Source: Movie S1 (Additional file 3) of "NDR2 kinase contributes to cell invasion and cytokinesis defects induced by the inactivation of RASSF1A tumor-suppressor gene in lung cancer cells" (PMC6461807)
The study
The authors use siRNA to silence RASSF1A, NDR1 or NDR2 in human bronchial epithelial and lung cancer cell lines, and test what this does to cell migration, invasion and division.

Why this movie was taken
It is the control of a pair. H1650 human lung cancer cells, which lack RASSF1A, were transfected with a non-silencing siRNA (siNeg) and filmed on collagen IV; the companion movie shows H1650 cells given NDR2 siRNA. The text cites the pair with its wound healing and invasion assays. In the wound healing assay, cells were treated with mitomycin C to limit division and an artificial wound was made; whether this exact protocol applies to the movie is not stated. Single panel, greyscale transmitted light, with no fluorescent marker described. The printed clock runs from 0 to 90 min. The methods give 2-min intervals and a 20x or 60x objective for live imaging in general. No scale bar.

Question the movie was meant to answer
How do control H1650 cells behave and move on collagen IV, as a baseline for comparison with NDR2-silenced cells?

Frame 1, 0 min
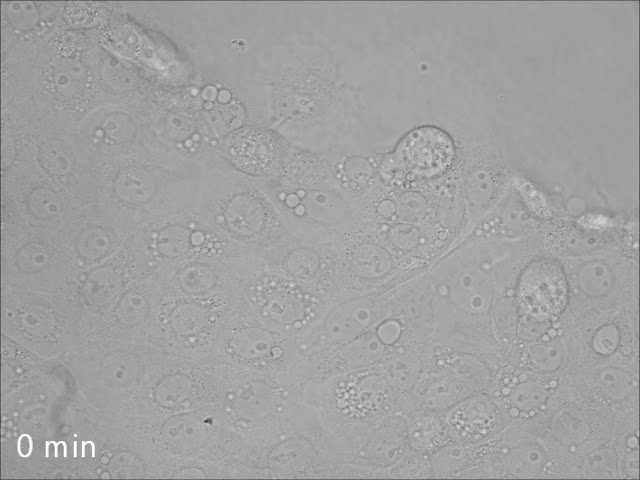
H1650 lung cancer cells form a nearly continuous epithelial sheet here, with one free margin facing open collagen IV, a basement-membrane protein that epithelial cells generally grip through integrins. At such an edge, cells typically advance by pushing out actin-driven lamellipodia, anchoring them to the matrix and contracting behind through Rho and myosin, while cell-cell junctions pass the pull to followers. RASSF1A, a Hippo-pathway scaffold that these cells lack, normally helps regulate NDR kinases and the cytoskeleton. With a non-silencing siRNA, NDR2 should remain present, so this movie sets the baseline for asking whether NDR2 supports that movement.

At the start, the sheet is well spread: behind the margin, flat cells show oval nuclei with nucleoli, many ringed by round droplets or vacuoles whose contents cannot be identified without a marker. The margin is uneven. One cell already extends a thin, granular apron into the free space, probably a lamella, whereas others are thick, elongated and refractile, as if less spread or partly retracted. Two rounded, granular cells, one at the margin and one within the sheet, could be in mitosis, loosely attached or dying; no aligned chromosomes are evident. A single frame cannot show whether the sheet is advancing.

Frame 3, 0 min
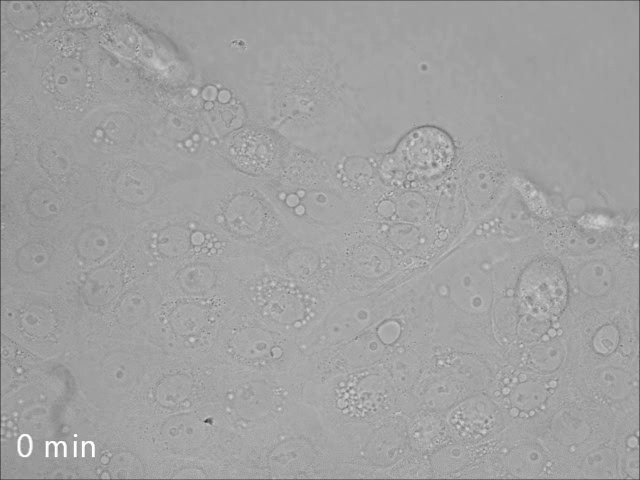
The H1650 sheet shows no visible change: the lamella-bearing cell at the margin, the thick elongated edge cells, both rounded cells and the perinuclear droplets all keep their shape and position. Because the clock still reads 0 min, little or no time has probably passed between these frames, so this stillness does not show that the cells are stalled. Lamellipodia typically extend and ruffle over tens of seconds to minutes, and even the small granules and droplets, which normally jostle within a living cytoplasm, have not shifted noticeably. Whether these control cells, with NDR2 presumably intact, advance over collagen IV therefore remains open, as does the fate of the two rounded cells.

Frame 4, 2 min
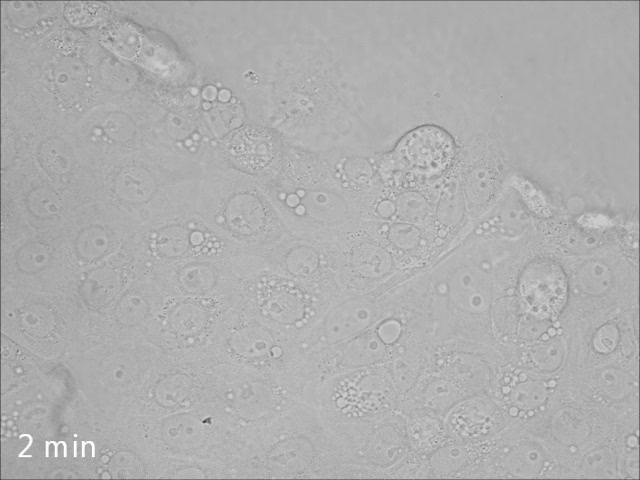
Over these first two minutes, the H1650 cells are active inside while the sheet holds its ground. Small granules around several nuclei have rearranged, whereas the nuclei, larger droplets and cluster-bearing cells keep nearly the same positions. The granules are probably endosomes, lysosomes or other small organelles, moved by microtubule motors or jostled by the cytoplasm; large droplets meet more drag and often move less. A slight focus change may also bring some granules in or out of view, so individual paths cannot be traced.

The largest movement lies outside the sheet: a loose granular cluster off the margin travels most of a nuclear diameter toward the lamella-bearing cell, far faster than any cell here, so it is probably a detached fragment or debris carried by the medium.

The margin has not clearly advanced. The apron of the lamella-bearing cell looks fainter, but that could be focus and does not establish retraction. Epithelial sheets commonly migrate at well under 1 µm per minute, so two minutes may be too short to reveal progress. Both rounded cells persist without visible division, spreading or detachment.

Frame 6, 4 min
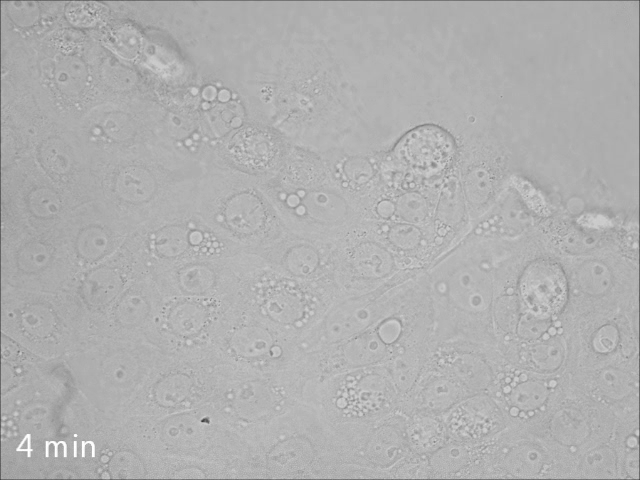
Organelle traffic goes on inside the H1650 cells while the sheet stays put. Around one well-spread nucleus behind the margin, the small dark granules have rearranged again, yet the nucleus and the large droplets in neighbouring cells barely move. This fits local motor-driven transport or jostling better than movement of whole cells. Cell borders look sharper, but a small focus change could explain this, so it does not show junctions strengthening or tension rising.

At the margin, a granular cluster beside the lamella-bearing cell now lies closer to its body. It could be material carried rearward on the cell surface by actin flow, but the displacement is large for two minutes and drifting debris is at least as likely. The free edge shows no clear advance. Both rounded cells persist; the contents of the inner one have shifted, with no aligned chromosomes or cleavage furrow to indicate division.

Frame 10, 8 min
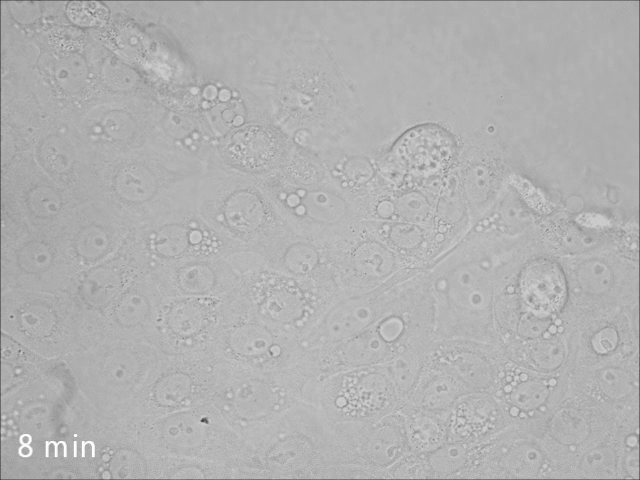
The H1650 sheet is only just beginning to show its own motion over these four minutes. The fastest nuclei, one beside the marginal rounded cell and one well-spread nucleus behind the margin, shift outward by about a twentieth of a nuclear diameter, while many others move less. That is the scale expected of slow epithelial crawling and is easy to miss between frames. The contents of both rounded cells keep shifting, so their cytoplasm is still mobile, but neither forms a cleavage furrow, spreads clearly or detaches. That motion alone cannot distinguish active transport from passive jostling.

The granular cluster beside the lamella-bearing cell has travelled past its cell body toward the neighbouring granular cell, covering roughly a nuclear diameter or more and changing from a dark, grainy clump to a rounded, vesicle-like body. Such a fast path, with a change in shape or height, favours a loose cell fragment or debris rolling over the surface over steady rearward actin flow, although the cell surface could still be carrying it. A small particle in the open space also moved and then stopped, so loose material is shifting here without cell migration.

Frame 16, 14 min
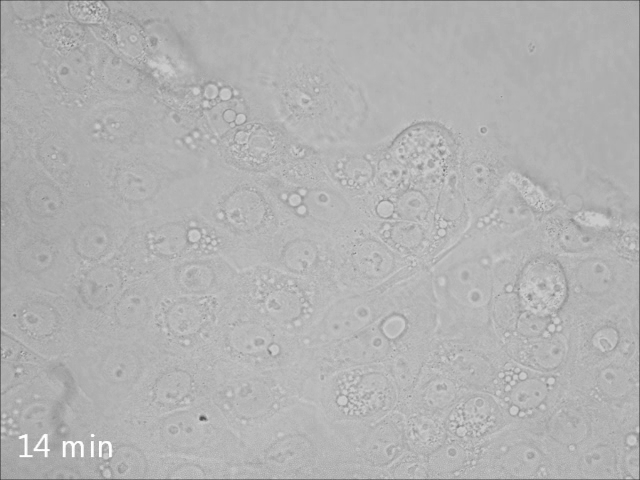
The lamella-bearing cell at the margin shows its spread outline more fully: its apron, faint and streaked at 8 min, becomes a smoother, rounded fan by 14 min, extending into the open collagen IV and back to its neighbours. It could be spreading on new actin polymerisation and adhesions, although changing focus probably also makes the outline easier to see, so protrusion is not certain. Its body barely moves.

The sheet creeps on beneath this. The nucleus beside the marginal rounded cell and a well-spread nucleus behind the edge each shift outward by roughly a fifteenth of a nuclear diameter, so movement is not confined to the front row.

The loose rounded body has come to rest against the granular cell just behind the lamella-bearing one and looks crumpled, so it has probably stuck there. That granular cell now shows a nucleus-like outline and vacuoles, and at the far end of the margin the refractile patch on a thick cell shrinks as a nucleus beside it becomes clearer. These cells may be flattening, or the focal plane may have dropped below their upper surfaces.

Deeper in the sheet, perinuclear granules keep rearranging. Both rounded cells persist without dividing, their contents still shifting.

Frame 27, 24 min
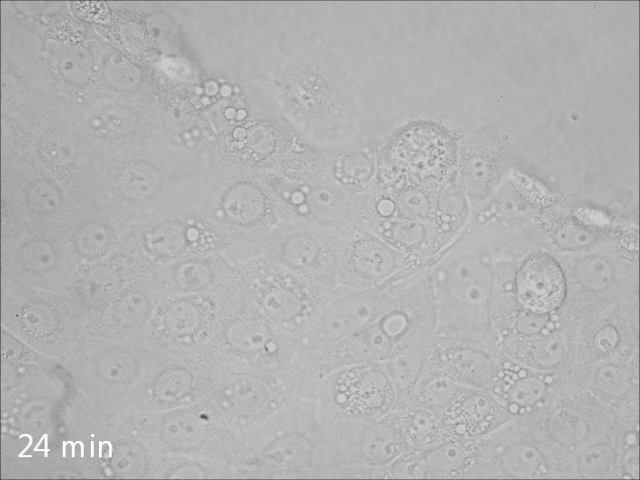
The H1650 sheet is now visibly creeping toward the open collagen IV, with cells behind the margin as well as at it. Over these ten minutes, a well-spread nucleus two or three cells back and the nucleus beside the marginal rounded cell move outward by roughly a sixth of a nuclear diameter. The lamella-bearing cell and its granular neighbour move about a tenth, while nuclei deepest in the sheet hardly move. Such unequal motion cannot be stage drift. Followers are probably crawling themselves, as well as being pulled through junctions.

The fan of the lamella-bearing cell fades, and a border appears along its side toward the sheet, which fits its rear skirt beginning to draw in, though focus contributes.

The rounded granular cell at the margin looks slightly broader with a less sharply domed edge, and its contents rearrange. It may be flattening as its cortex relaxes and adhesion grows, although a focal shift could contribute. Below it, the boundary of the small cell cluster appears more curved, probably because its outer neighbour is sliding outward past it. The inner rounded cell keeps its shape without a cleavage furrow.

Deeper in the sheet, a large vacuole that has held a curved inclusion since the start narrows toward a teardrop, the inclusion turned toward its narrow end; its identity is unknown.

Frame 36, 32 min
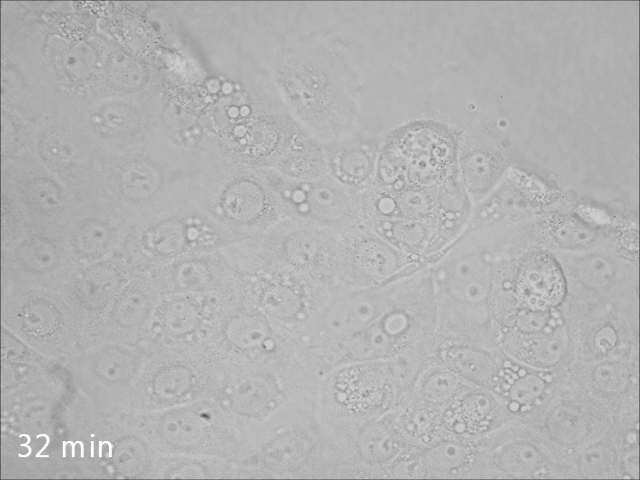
The H1650 sheet keeps advancing toward the open collagen IV, and the margin now clearly leads. Edge nuclei beside the marginal rounded cell and along the stretch behind the lamella-bearing cell, with their droplet clusters, shift outward or along the margin by roughly a tenth of a nuclear diameter. Several nuclei deeper in the sheet follow by a little less, while the deepest stay nearly still. Edge cells are probably pulling on new adhesions, and their followers' own traction and stretching take up the difference.

The lamella-bearing cell has a clearer border on its side toward the sheet, which fits a rear edge pulling free of its neighbours. Its body travels only slightly outward.

Around the small cluster below the marginal rounded cell, two thin boundary lines now read as one stronger, continuous ridge, perhaps overlapping edges folding together or a contact under tension. Both rounded cells rearrange their vacuoles and granules without dividing. The marginal one has a lower, more complete rim on its flank toward the lamella-bearing cell, so it may still be flattening, although a gradually changing focus could help.

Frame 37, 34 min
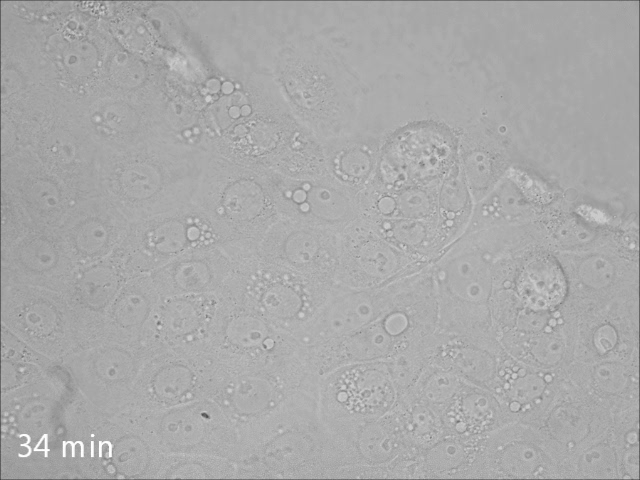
The H1650 sheet makes no large step in these two minutes: most marginal and deeper nuclei shift by only a few hundredths of a nuclear diameter, and the nucleus beside the marginal rounded cell slightly more. That is what slow, continuous crawling would give over so short a time, so it does not show a pause.

Droplets and cell borders sharpen across the sheet while the tall rounded cells' contents blur, which points to a focal plane nearer the substrate rather than a tissue-wide response. The ridge beside the small cluster again separates partly into thin lines, so its apparent merging at 32 min was probably at least partly focus, not folding or rising tension. Thin borders between the cluster's cells now show too, supporting closely packed neighbours.

The fine perinuclear granules still rearrange, though focus limits what can be traced. Neither rounded cell divides, detaches or clearly spreads.

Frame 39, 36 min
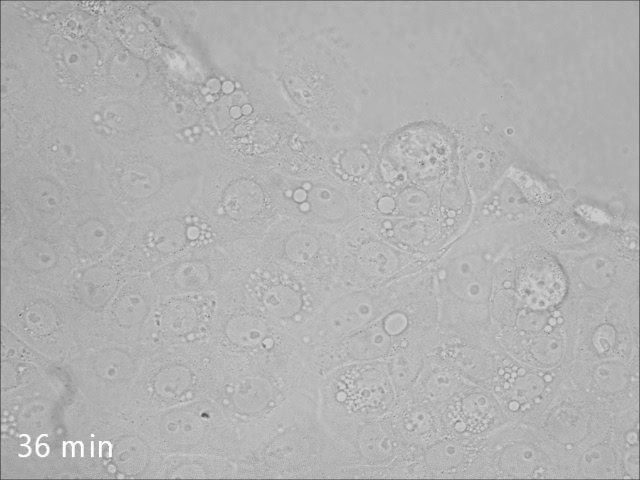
Granules keep moving inside the H1650 cells while the sheet creeps almost imperceptibly. Around one well-spread nucleus deep in the sheet, the dark granules have regrouped on both sides, while that nucleus and its neighbours hold position, so this movement is within the cytoplasm rather than migration of the cell. Motor transport along microtubules would fit, but two-minute sampling cannot separate it from jostling.

The nucleus beside the marginal rounded cell again leads, shifting outward by about a twentieth of a nuclear diameter, and the lamella-bearing cell by about half as much; most other cells move too little to judge over this interval. Edge cells are thus not advancing in step.

Among the larger compartments, the big vacuole keeps its slightly oval outline, while the inclusion in the teardrop-shaped vacuole has turned a little, which suggests that its contents are mobile.

The vacuoles in the inner rounded cell stand out more sharply, but a focus change could account for this, as for the clearer cell borders; neither rounded cell divides. The small particle off the margin has drifted again, as loose material would.

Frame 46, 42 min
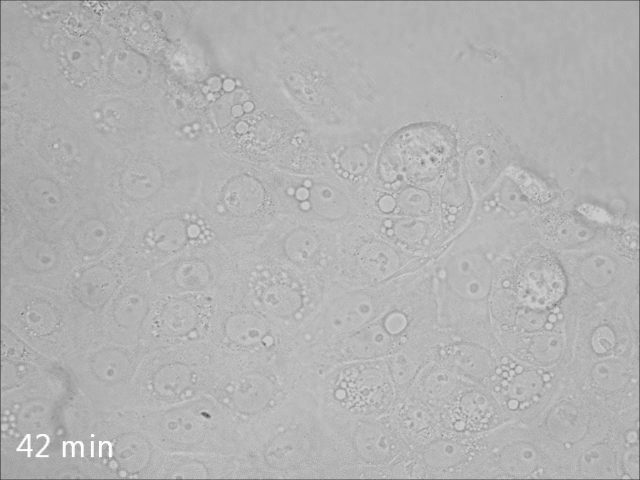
The H1650 sheet is moving, and the lamella-bearing cell now joins in more strongly. Over six minutes its body shifts outward by about a tenth of a nuclear diameter, faster than before, with its sharp rear border following. A well-spread nucleus behind the margin moves about as far and the nucleus beside the marginal rounded cell slightly less. Other deep nuclei move by half of this or less, and the deepest hardly at all. This uneven motion is crawling, not drift. A cell that moves its body and rear together is probably contracting behind while its front holds the matrix.

The large oval vacuole has become somewhat rounder. In the other, the inclusion has tilted within a more oval outline. Both would fit soft, fluid-filled compartments whose shape follows the squeezing of the surrounding cytoplasm and their own membrane tension. In the granular cell at the margin, a droplet beside the nucleus becomes distinct as the granules around it regroup; it may have moved up or simply come into focus.

In the inner rounded cell, a granular zone with few vacuoles begins to extend at the end facing the margin, so the cell may be starting to lengthen. Neither rounded cell divides.

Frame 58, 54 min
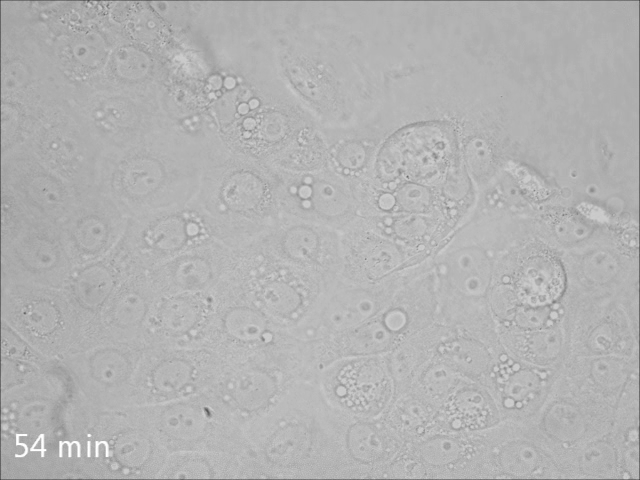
The H1650 cells advance at unequal speeds toward the open collagen IV. The nucleus beside the marginal rounded cell leads, moving outward by roughly a fifth of a nuclear diameter in 12 minutes and sliding past that slower rounded cell. The lamella-bearing cell and its granular neighbour move about a sixth and a little less, the neighbour partly along the edge. Many nuclei deeper in the sheet follow by about a tenth, while the deepest hardly move. The sheet therefore moves together, but neighbours change places as they go, as in a fluid-like tissue whose junctions can remodel.

The lamella-bearing cell also looks more elongated, with its long axis along the margin. Its bright rear border draws away from the granular cell, although its front is too faint to show how far it has gained ground.

The vacuole with the inclusion loses its bright outline around 46–48 min but remains visible with the inclusion inside, so it has dimmed, probably with a small change in height or focus, rather than collapsed. The other large vacuole stays sharp and is nearly round.

The inner rounded cell lengthens a little toward the margin as its granular end grows. Neither rounded cell furrows or detaches.

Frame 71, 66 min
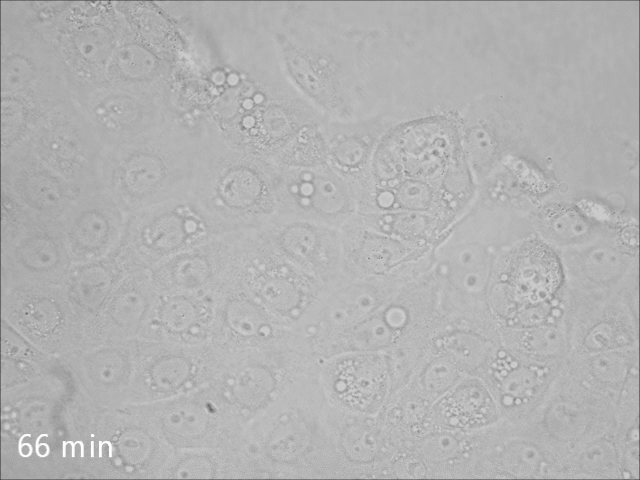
The H1650 margin keeps advancing as a group. The nucleus beside the marginal rounded cell moves outward by almost a quarter of a nuclear diameter, the lamella-bearing cell and a refractile edge cell by about a sixth, and the droplet pairs and granular cell behind by about an eighth. Nuclei several cells deep follow by roughly a tenth, while the deepest barely move, so the motion is graded and not drift. Junctions probably pass on some of the pull, while followers may crawl as well.

The marginal rounded cell's outer edge now pushes outward too, so it is no longer simply being overtaken.

The inner rounded cell changes shape progressively. Its domed outline lengthens toward the margin into a blunt point, and granular cytoplasm fills that end as the vacuoles crowd into the other. This fits a rounded cell relaxing its cortex and starting to spread, or being stretched by its neighbours; focus alone is less likely because the outline changes steadily. Without a furrow, division has no support.

Beside the small cluster, the ridge becomes kinked and its tail shorter, perhaps through retraction of an overlapping edge as the outer neighbour slides outward.

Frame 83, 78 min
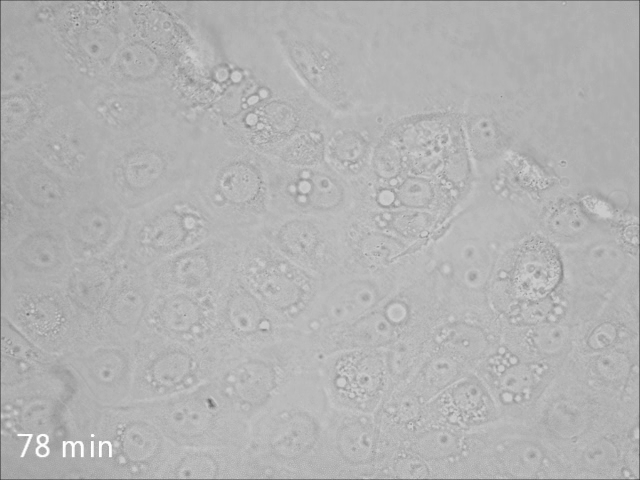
The front of the H1650 sheet is creeping slightly faster. The nucleus beside the marginal rounded cell moves outward by about a quarter of a nuclear diameter and the lamella-bearing cell by about a fifth. The nearby droplet clusters and granular cell advance by only about an eighth, and many nuclei several cells deep by about a tenth. The lamella-bearing cell is thus pulling ahead: its thick, bright rear border moves away from the followers, as expected of a cell contracting behind while its junctions loosen. Its front is still too faint to measure. One droplet in the lagging group now looks oval, perhaps squeezed as the cytoplasm deforms, though two overlapping droplets could look the same.

The inner rounded cell rounds off its blunt point but keeps its longer form and becomes narrower, so its lengthening has not been undone. Pull from advancing neighbours or its own cortex could hold this shape; still no furrow appears.

Around the marginal rounded cell, the contact with its fast outer neighbour becomes a straighter, stronger ridge, and the kinked ridge beside the small cluster straightens too. Rising tension or overlap where one cell slides past another could explain both, with some contribution from focus.

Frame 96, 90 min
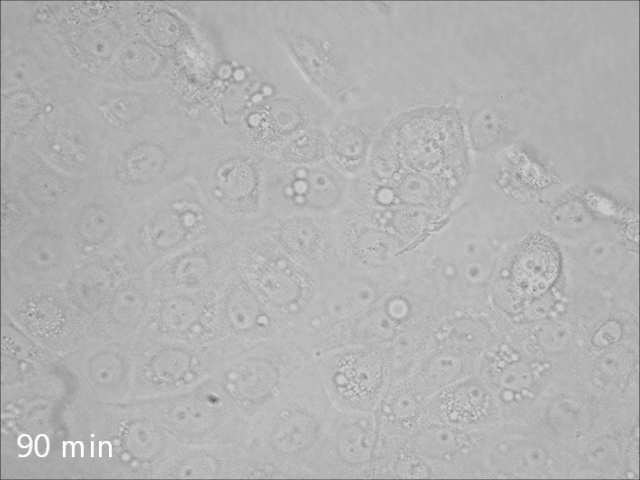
The H1650 sheet ends the movie still advancing toward the open collagen IV. The nucleus beside the marginal rounded cell and the lamella-bearing cell move outward by about a sixth of a nuclear diameter or slightly more, as does one well-spread nucleus behind the margin. Droplets and a granular cell at the edge now move only about a twelfth, mostly along it, and the deepest nuclei stay almost still. The lamella-bearing cell therefore widens its lead over the followers. Traction by edge cells, junctional pull and crawling by followers probably combine here.

The inner rounded cell stays a long, narrow, tilted oval without spreading or furrowing, so sustained stretching by its contractile cortex or neighbours fits better than division. The marginal rounded cell's outer edge moves outward slightly as its vacuoles regroup. Its straight contact ridge dims a little over the last few minutes but remains, so focus or a modest fall in tension could account for it.

As a baseline, these control cells show active cytoplasm and slow, continuous but uneven advance over 90 minutes, with no clear division. Whether NDR2 supports that crawling needs the silenced cells for comparison.

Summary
H1650 cells form an epithelial sheet with one free edge on collagen IV. In such sheets, edge cells generally pull on matrix adhesions through actomyosin, and junctions pass the pull backward; in other epithelia, cells 2–6 rows back can build up high traction and pull on future leaders (PMC6110746). Here the sheet creeps outward throughout the movie. The motion is too small to see over two minutes, detectable by 8–14 min and plain by 24 min, and it quickens modestly later, with no real pause.

By 90 min the nucleus beside the marginal rounded cell has moved outward by nearly one and a half nuclear diameters. The lamella-bearing cell and one well-spread nucleus behind the margin have moved about one, and a typical point in the sheet about half. Some of the deepest cells moved only about a sixth, so drift cannot explain the motion. The marginal rounded cell, a sharp dome at 0 min, broadened by 32 min, which suggests flattening, helped in appearance by focus. The inner one lengthened from about 36 to 60 min, then stayed long and grew narrower. No division was visible.

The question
Partly. Control cells stay mostly joined and advance slowly, continuously and unevenly, with active cytoplasm. If a nucleus is 10–15 µm across (my assumption), the fastest cell averaged roughly 0.15–0.25 µm per minute, the lamella-bearing cell 0.1–0.2, and the sheet as a whole under 0.1. Without a scale bar, a certain substrate landmark or more fields, this is only a rough baseline. Lamellipodia were too faint to measure. The absence of division says little, given the short movie and possible mitomycin C. In the companion movie of NDR2-silenced cells, the cells are much sparser and move in differing directions. Density alone could cause that, so one pair of fields cannot show what NDR2 does.

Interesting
First, the lamella-bearing cell is slow until about 36 min, then roughly doubles its pace, and its rear border pulls away from its followers. It may be a leader cell, or be loosening from the sheet. Its outward movement is fairly certain; its role is not. Label E-cadherin and F-actin, track nuclei against substrate beads, and ablate this cell to see whether followers slow.

Second, the fastest nucleus slides outward past the slower marginal rounded cell. As it goes, the long boundary beside the small cluster at 0 min curves and shortens to a stub, and the contact between the two cells becomes a bright, straight ridge after about 68 min. Neighbour exchange is probable, with tension or overlap at the contact. Membrane and myosin reporters in confocal stacks, with laser cuts to test tension, could separate these.

Third, a vacuole holds a curved inclusion from 0 to 90 min. It dims around 46–48 min but never disappears, and the inclusion turns inside it. It could be a macropinosome, a lysosomal vacuole or an engulfed body; confidence is low. Dextran uptake, LAMP1 and DNA labels would test this.

